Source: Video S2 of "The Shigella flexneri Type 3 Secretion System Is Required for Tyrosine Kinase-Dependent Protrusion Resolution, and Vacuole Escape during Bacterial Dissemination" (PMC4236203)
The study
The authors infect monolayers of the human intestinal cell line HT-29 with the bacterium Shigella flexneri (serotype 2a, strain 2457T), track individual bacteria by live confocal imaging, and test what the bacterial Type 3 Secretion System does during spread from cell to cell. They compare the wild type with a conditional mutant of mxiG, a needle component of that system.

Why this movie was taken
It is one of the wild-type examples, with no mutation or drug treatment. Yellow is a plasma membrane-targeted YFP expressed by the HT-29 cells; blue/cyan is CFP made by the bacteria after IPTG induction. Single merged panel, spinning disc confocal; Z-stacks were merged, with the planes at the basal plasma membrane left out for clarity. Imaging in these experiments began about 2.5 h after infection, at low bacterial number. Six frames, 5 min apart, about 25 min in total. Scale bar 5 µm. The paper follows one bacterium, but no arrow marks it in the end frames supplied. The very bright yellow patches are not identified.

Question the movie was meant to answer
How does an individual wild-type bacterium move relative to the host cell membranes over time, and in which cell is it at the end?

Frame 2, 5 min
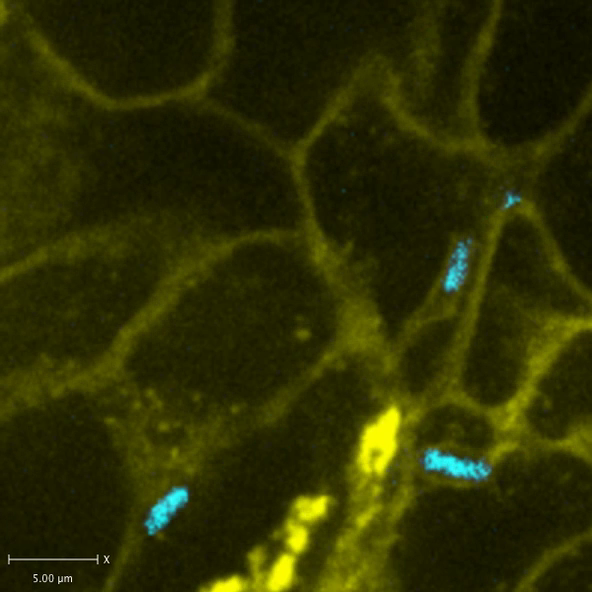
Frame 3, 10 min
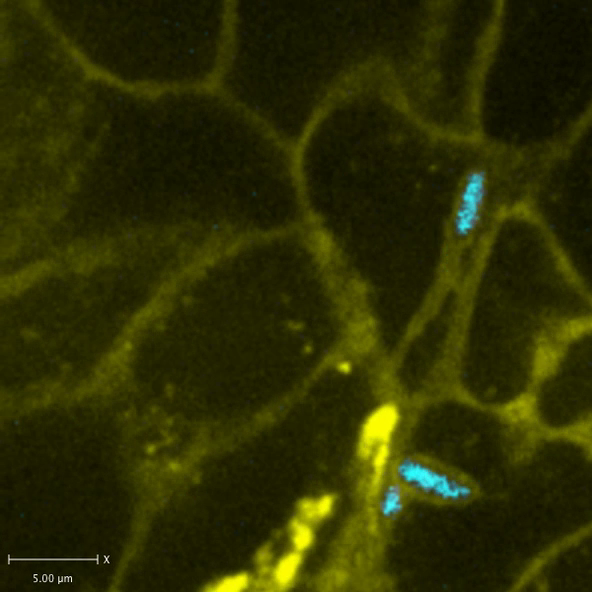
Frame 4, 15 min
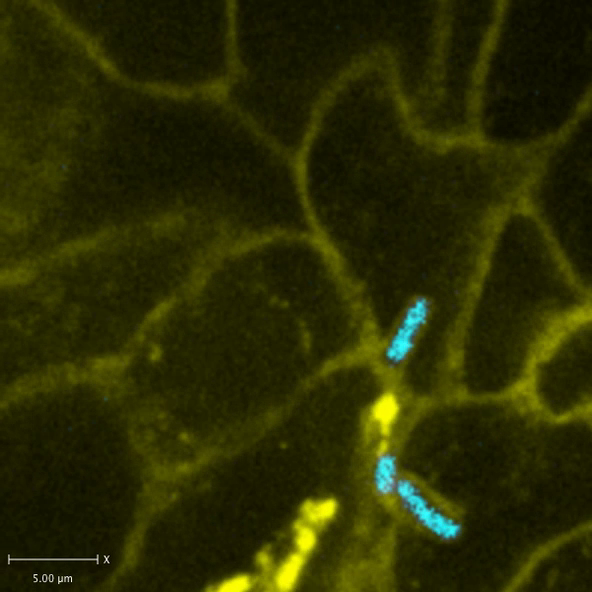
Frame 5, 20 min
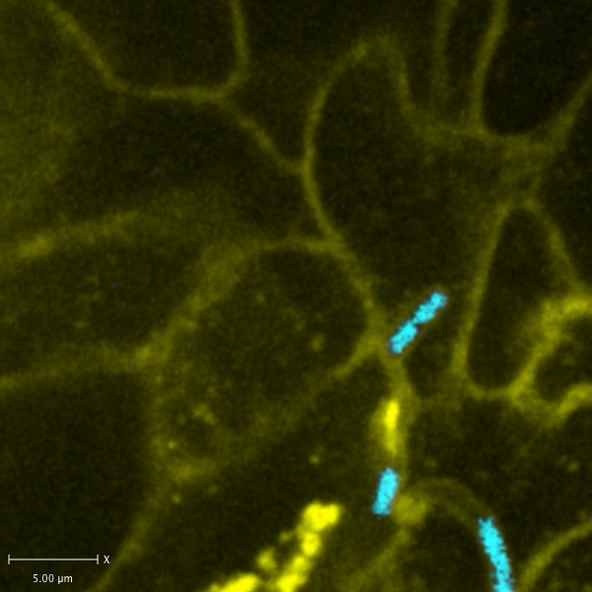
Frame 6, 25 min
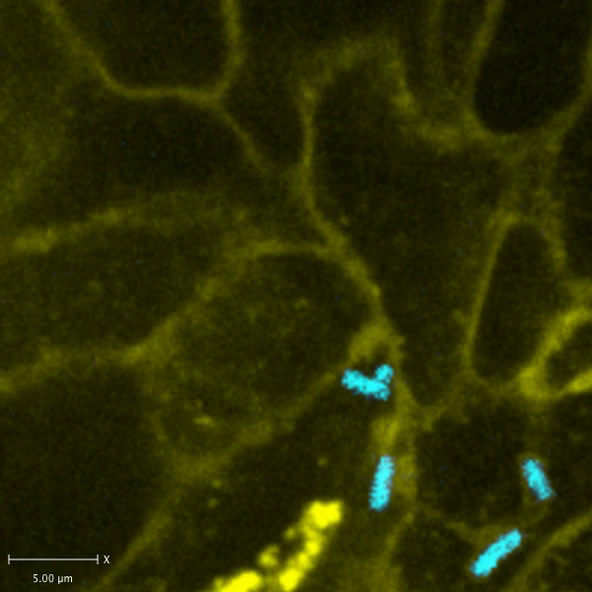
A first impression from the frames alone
A wild-type bacterium draws back from a long protrusion, pauses at the border and apparently re-enters its probable donor cell. Frames: a rod with YFP along its flanks trails paired YFP membranes toward the junction at 5 and 10 min. It lies about 8 µm back at 15 min with the long membranes gone, stays at the junction at 20 min, and is absent there at 25 min, when a CFP pair lies in the bright-patch cell. Established: actin pushes the protrusion out, and transfer needs scission and then vacuole escape. Inference: forward push was lost before scission and membrane tension pulled the protrusion in. The return has two stages, fast retraction and then a pause of at least one interval at the protrusion mouth, so a sheathed rod at the border need not be a nascent vacuole. The rod's origin before 5 min is uncertain. The rod at the multicellular junction at 0 min was nearer than the cytosolic pair, so 'return' to the original donor is not proven.

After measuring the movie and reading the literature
Failed Shigella protrusion collapses back to its base
One Shigella bacterium that had pushed a long membrane finger into a neighbouring cell was drawn back, stayed at the border for at least one five-minute interval, and then lay unsheathed in the cell at the finger's base, which is the event this movie was published to show.

First, what could not be tested: there is one membrane colour, 5 min sampling and no actin or tension marker, so donor identity, continuity of the neck and cause are not proven by this movie. The border hold did not repeat in the only other clear retraction.

Shigella spreads by pushing a finger of its host's membrane into a neighbour, which must pinch off before the bacterium can escape into the new cell. The reader proposed that here the finger drew back and returned its bacterium.

The pixels agree for this one event. At 5 and 10 min a sheathed rod lies in the large upper cell, with paired membranes running back to the border with the bright-patch cell. By 15 min it has moved back 7.1 µm; drift is at most 3.3 px, about 0.17 µm. The long membranes are gone and a one-rod sheath sits on the border at 15 and 20 min, with only 0.7 µm of movement. At 25 min a pair lies on the bright-patch side. Following the outline, YFP ridges occupy 4, 6, 6 and 6 of 8 sectors at 5-20 min, and 1 of 8 at 25 min; three cytosolic rods score 0, a sheathed neighbour 6. Lengthening, constriction and then a pair of similar area fit one dividing bacterium.

Some results count against a simple return. The rod at the upper junction shrank from 534 to 73 px as the tracked rod appeared, so that origin is not excluded. Fig 4B's 20 min panel differs from movie frame 5, so a time point may be missing or mislabelled.

The authors published this movie as protrusion failure. Fig 4B follows the same bacterium, and 13 of 60 wild-type bacteria did likewise; Fig 6B plots time in failed protrusions. Figs 3 and 7 add no retraction dynamics. S4 shows the mutant version.

The proposed cause, lost push and then membrane tension, is untested. Later work correlates failure, in wild type and an ipgD mutant, with new cortical actin; that mutant keeps comparable ARP2/3 at the bacterial pole. Tethered vacuole-like protrusions, which can also retract, are known, so the warning about sheathed rods is sound but not new.

What is left is the hold at the border with division under way: 1 of 2 clear retractions, absent in S4. Conclusion: a real event, already reported by the authors, with an untested mechanism and one minor unrepeated detail.

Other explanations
1. Same retraction, but the rod came from the upper junction (so not a return to its donor): about 7%. For: nearer, and the junction object shrank 534 to 73 px from f1 to f2. Against: membranes trail to the lower border; one of two bright-patch-cell rods is also absent at f2; authors' arrow marks the bright-patch-cell rods as origin.
2. Sealed vacuole by f4, then escape into the bright-patch cell: about 7%. For: close sheath at f4-f5, continuity of the neck not resolvable. Against: base stays on the border; exit within 10-15 min, against a 31 min mean for wild-type vacuole escape, though this mean does not exclude a quick case.
3. Different rods at f3, f4 and f6: about 8%. For: 7 µm jumps at 5 min sampling, possible missing time point. Against: no other rod or sheath there, lengthening, constriction then pair.
4. Subtype, not alternative: a tethered vacuole-like protrusion retracted, about 15% within the best explanation. Known under PIK3C3 inhibition. Against: two separate neck membranes at f2-f3.
5. Drift, focus or bleaching alone: not a credible cause of a 7.1 µm move with drift up to 3.3 px and a working sheath control.

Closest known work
Nearest is the source, PMC4236203 (opened): same bacterium, same movie, same conclusion. Left over: the hold at the border and the division during return, not discussed in the passages read.
PMC8853559 (opened): Shigella in HT-29 at 2 min intervals, protrusion collapse to the primary cell; its S3 Movie legend describes a pause in elongation with cortical actin build-up, then collapse. Differs: that pause precedes collapse; here the hold follows most of the retraction.
PMC12165337 (opened): 23% of protrusions in mock-treated cells retract; tethered vacuole-like protrusions retract under PIK3C3 inhibition. Differs: tethered retraction is reported with the drug; staging at the border not described in passages read.
PMC4786538 (opened): membrane-lined bacteria can still be tethered to the donor, so a sheath alone does not prove a vacuole.
PMC12421892 (opened): Listeria; the passages found concern rupture of donor membrane, not return.
Search results only, not opened: PMC11796396, PMC3728924, PMC3930863, PMC6363384.

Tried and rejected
Drift as cause: rejected. First sheath test on the f6 pair: weak because the profile crossed a V shape; replaced by the outline test with controls. Border hold as a general stage: counted against by S4, one border frame. S3 and S5 frames viewed to near completion: no clear further retraction, one ambiguous border rod in S5. Repeated frames: none (differences 7.8-8.7), but this cannot detect a missing frame. Upper-junction rod as origin: not favoured but not excluded, since its object shrank from 534 to 73 px.

